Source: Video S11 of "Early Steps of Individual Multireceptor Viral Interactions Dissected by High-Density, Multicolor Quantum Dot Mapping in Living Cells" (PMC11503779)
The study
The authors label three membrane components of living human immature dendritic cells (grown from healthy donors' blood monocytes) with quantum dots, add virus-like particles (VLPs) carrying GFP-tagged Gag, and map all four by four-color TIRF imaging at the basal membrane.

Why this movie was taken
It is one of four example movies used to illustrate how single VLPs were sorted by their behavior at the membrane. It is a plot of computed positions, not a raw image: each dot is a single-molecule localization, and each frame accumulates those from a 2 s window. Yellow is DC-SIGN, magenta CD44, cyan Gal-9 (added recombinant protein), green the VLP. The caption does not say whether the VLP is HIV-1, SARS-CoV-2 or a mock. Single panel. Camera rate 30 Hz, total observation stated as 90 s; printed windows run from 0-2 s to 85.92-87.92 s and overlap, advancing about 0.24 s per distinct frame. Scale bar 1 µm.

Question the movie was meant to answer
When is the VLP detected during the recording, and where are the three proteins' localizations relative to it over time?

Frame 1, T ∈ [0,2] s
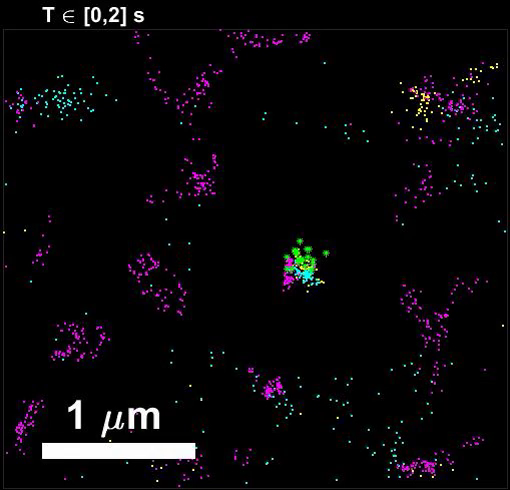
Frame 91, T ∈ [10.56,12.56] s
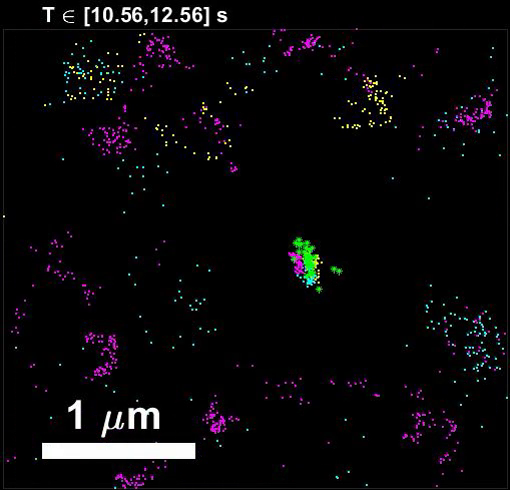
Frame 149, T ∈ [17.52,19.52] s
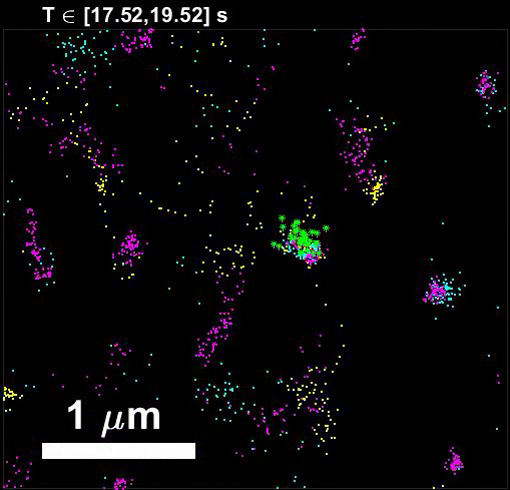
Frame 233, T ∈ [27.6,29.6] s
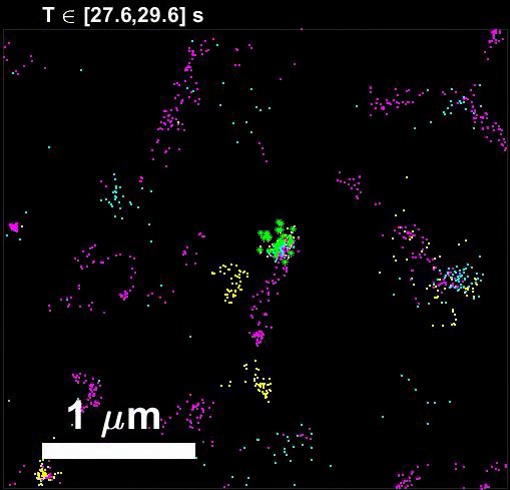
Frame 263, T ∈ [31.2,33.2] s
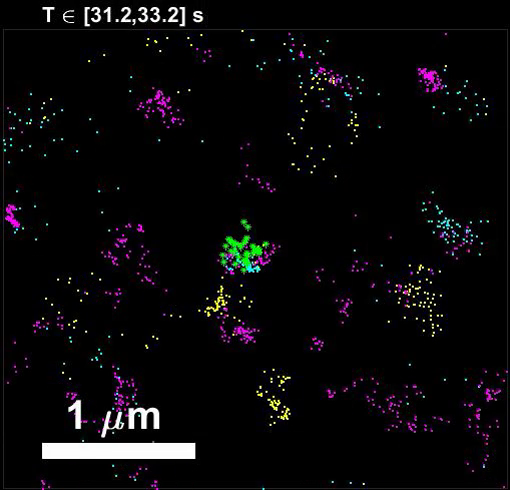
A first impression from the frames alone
Gal-9's constant presence, fixed offset and co-movement also fit GFP bleed-through, or Gal-9 riding on the particle itself. Gal-9 is seen at the particle throughout, at nearly one offset and direction, and follows every hop. CD44 and DC-SIGN come and go. The notes read this as a membrane contact plus channel misregistration. Two other readings are untested. First, GFP emission leaking into the Gal-9 channel would give this same permanence, co-movement and fixed offset. Second, Gal-9 could bind glycoproteins on the particle's own envelope, since enveloped particles can carry host glycoproteins such as CD44 (established knowledge), making Gal-9 a passenger rather than a cell-side anchor. Away from the particle, Gal-9 is usually more dispersed, so its compactness here needs explaining. This matters because Gal-9 is the movie's steadiest partner.

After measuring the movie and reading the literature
Gal-9 at one virus particle: not GFP leak
In one recording, the sugar-binding protein galectin-9 stays beside a single virus-like particle throughout; its tight spot argues against leaked virus fluorescence and the fixed gap matches the microscope's stated alignment error, but whether the protein sits on the cell or on the particle was not tested.

On dendritic cells, Gal-9 is thought to tie DC-SIGN to CD44. In this persistent-VLP movie the question is whether the steady Gal-9 beside one particle is a cell-side partner, leaked GFP light, or Gal-9 carried by the particle. The deciding tests, labelled Gal-9 on isolated VLPs and raw intensities, are not available, so the last choice stays open.

The observation largely holds. At least three Gal-9 dots lie within 200 nm in 44 of 45 near-independent windows, offset 98 nm downward, against 21% at random places. Gal-9 follows the VLP (r = 0.73, 0.67). But CD44 is present in 97% of windows and DC-SIGN in 71%, both above controls, and both co-move more loosely.

Leaked GFP is a poor explanation. The paper measures about 3% leakage into the Gal-9 channel. A leaked copy, simulated behind the same green symbols, would look 88-109 nm wide; 0 of 40 windows reach that, median 39 nm. In the appearing movie Gal-9 held the site in 14 of 14 windows while green was nearly absent. The vanishing VLP has fewer clustered Gal-9 dots, though 4 of 11 windows overlap S11, at scattered positions. These are single VLPs.

The reverse leak, Gal-9 into GFP, is larger (about 10%) and the first reader missed it. GFP without Gal-9 in the vanishing movie and Gal-9 without green in others speak against it. But S11 and the appearing movie hold no green-free Gal-9 cluster both as tight and as dense, and green rises over time, so it stays at 10%.

The fixed offset needs no biology: the stated Gal-9 registration error is 96 nm. Direct checking away from the VLP is impossible.

The passenger reading survives. Gal-9/QD was washed once before VLPs were added, Gal-9 domains bind gp120, and mock VLPs still colocalize with Gal-9. Against it, all labels preceded GFP in the one appearing event and DC-SIGN co-moves here. The CD44-carrier version is weak.

Conclusion: real Gal-9 signal; cell-side site about 60% (inferred), particle-borne 20%, reverse leak 10%, aggregate 5%, forward leak 3%. Colocalization, crosstalk and registration are in the source paper (Figs 1-5, S1, S5 opened), so novelty is low. What remains is an untested passenger control.

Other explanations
1. Gal-9 riding on the particle (~20%). For: compact, fixed, co-moving; Gal-9/QD washed only once before VLPs were added, so free conjugate may remain (inference); Gal-9 domains bind gp120 at 1.1-5.3 uM; mock VLPs still colocalize with Gal-9 at roughly 12-28% (read from Fig 4C,D). Against: in other7 all three labels were at the site before GFP (1 of 1 appearing event; but GFP rises gradually, so an undetected VLP is not excluded); DC-SIGN, a cell receptor, co-moves in S11. The CD44-carrier version is weak: a review describes 293T cells as not expressing CD44, and the VLPs are HEK-293T made.

2. Reverse leak, Gal-9 QD605 into GFP (~10%), the largest crosstalk in Fig S1 (~10%). For: green rises instead of bleaching (Fig S5D) and is broader than Gal-9; within S11 only 9 of 133 no-green Gal-9 cluster-windows, and in other7 3 of 108, are as compact as the VLP's, and none is both compact and >=15 dots, so those movies offer no good matched control; S11 green and Gal-9 rates correlate weakly, rho = 0.21. Against: compact, dense Gal-9 without green occurs in 15 (other9) and 81 (other10) cluster-windows, repeated views of fewer clusters and other fields; other7 Gal-9 at the site had no green for 12-28 s; other9 shows GFP without Gal-9. Compactness is not brightness, so this is not decisive.

3. Broad-spectrum object or label aggregate seen in all channels (~5%). For: all colours co-move. Against: CD44 and DC-SIGN clouds vary separately; three colours without green in other7.

4. Forward GFP leak (~3%): above. Remainder ~2%: other.

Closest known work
Nearest: PMC11503779 (opened), the source: same movie, reports VLP/Gal-9 colocalization, crosstalk and registration error; does not separate cell-side from particle-borne Gal-9. Left as new: only a per-event check of bleed-through and the untested passenger question.
PMC13076257 (opened): Gal-9 N and C domains bind gp120 (1.1-5.3 uM) and trimeric gp140 better; whole virions shown on Gal-1 and Gal-8 beads, not Gal-9. Same: molecular basis; differs: no imaging.
PMC10668544 (opened): Gal-9 raises SARS-CoV-2 attachment and spike-ACE2 binding through glycans; VSV-G entry also raised; discusses a galectin lattice on virions. Differs: airway cells, bulk assays.
PMC8541244 (opened): CD44 in T-cell HIV-1 virions; 293T described as lacking CD44.
PMC12456409 (abstract only): Gal-9 organizes CD44 on dendritic cells.

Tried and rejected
QD blinking: gaps of 2.2-2.9 s without newly visible Gal-9 while green continued, but visible Gal-9 falls with occlusion (rho 0.43 with visible fraction), so not used. Intensities: not in a position plot. Drift as cause: disfavoured, weak (28 points). A check script returned nothing and was rewritten. Injected-dot test: S11 itself shows 3-18 dots where 60 injected would leave 32-50, so it is relative only; in a check two early other9 windows near 5-6 s had 18 and 10 Gal-9 dots within 200 nm. My earlier wording of 0-4 dots in other9 held only for a 98 nm ring; the densest-circle measure gives 0-7.

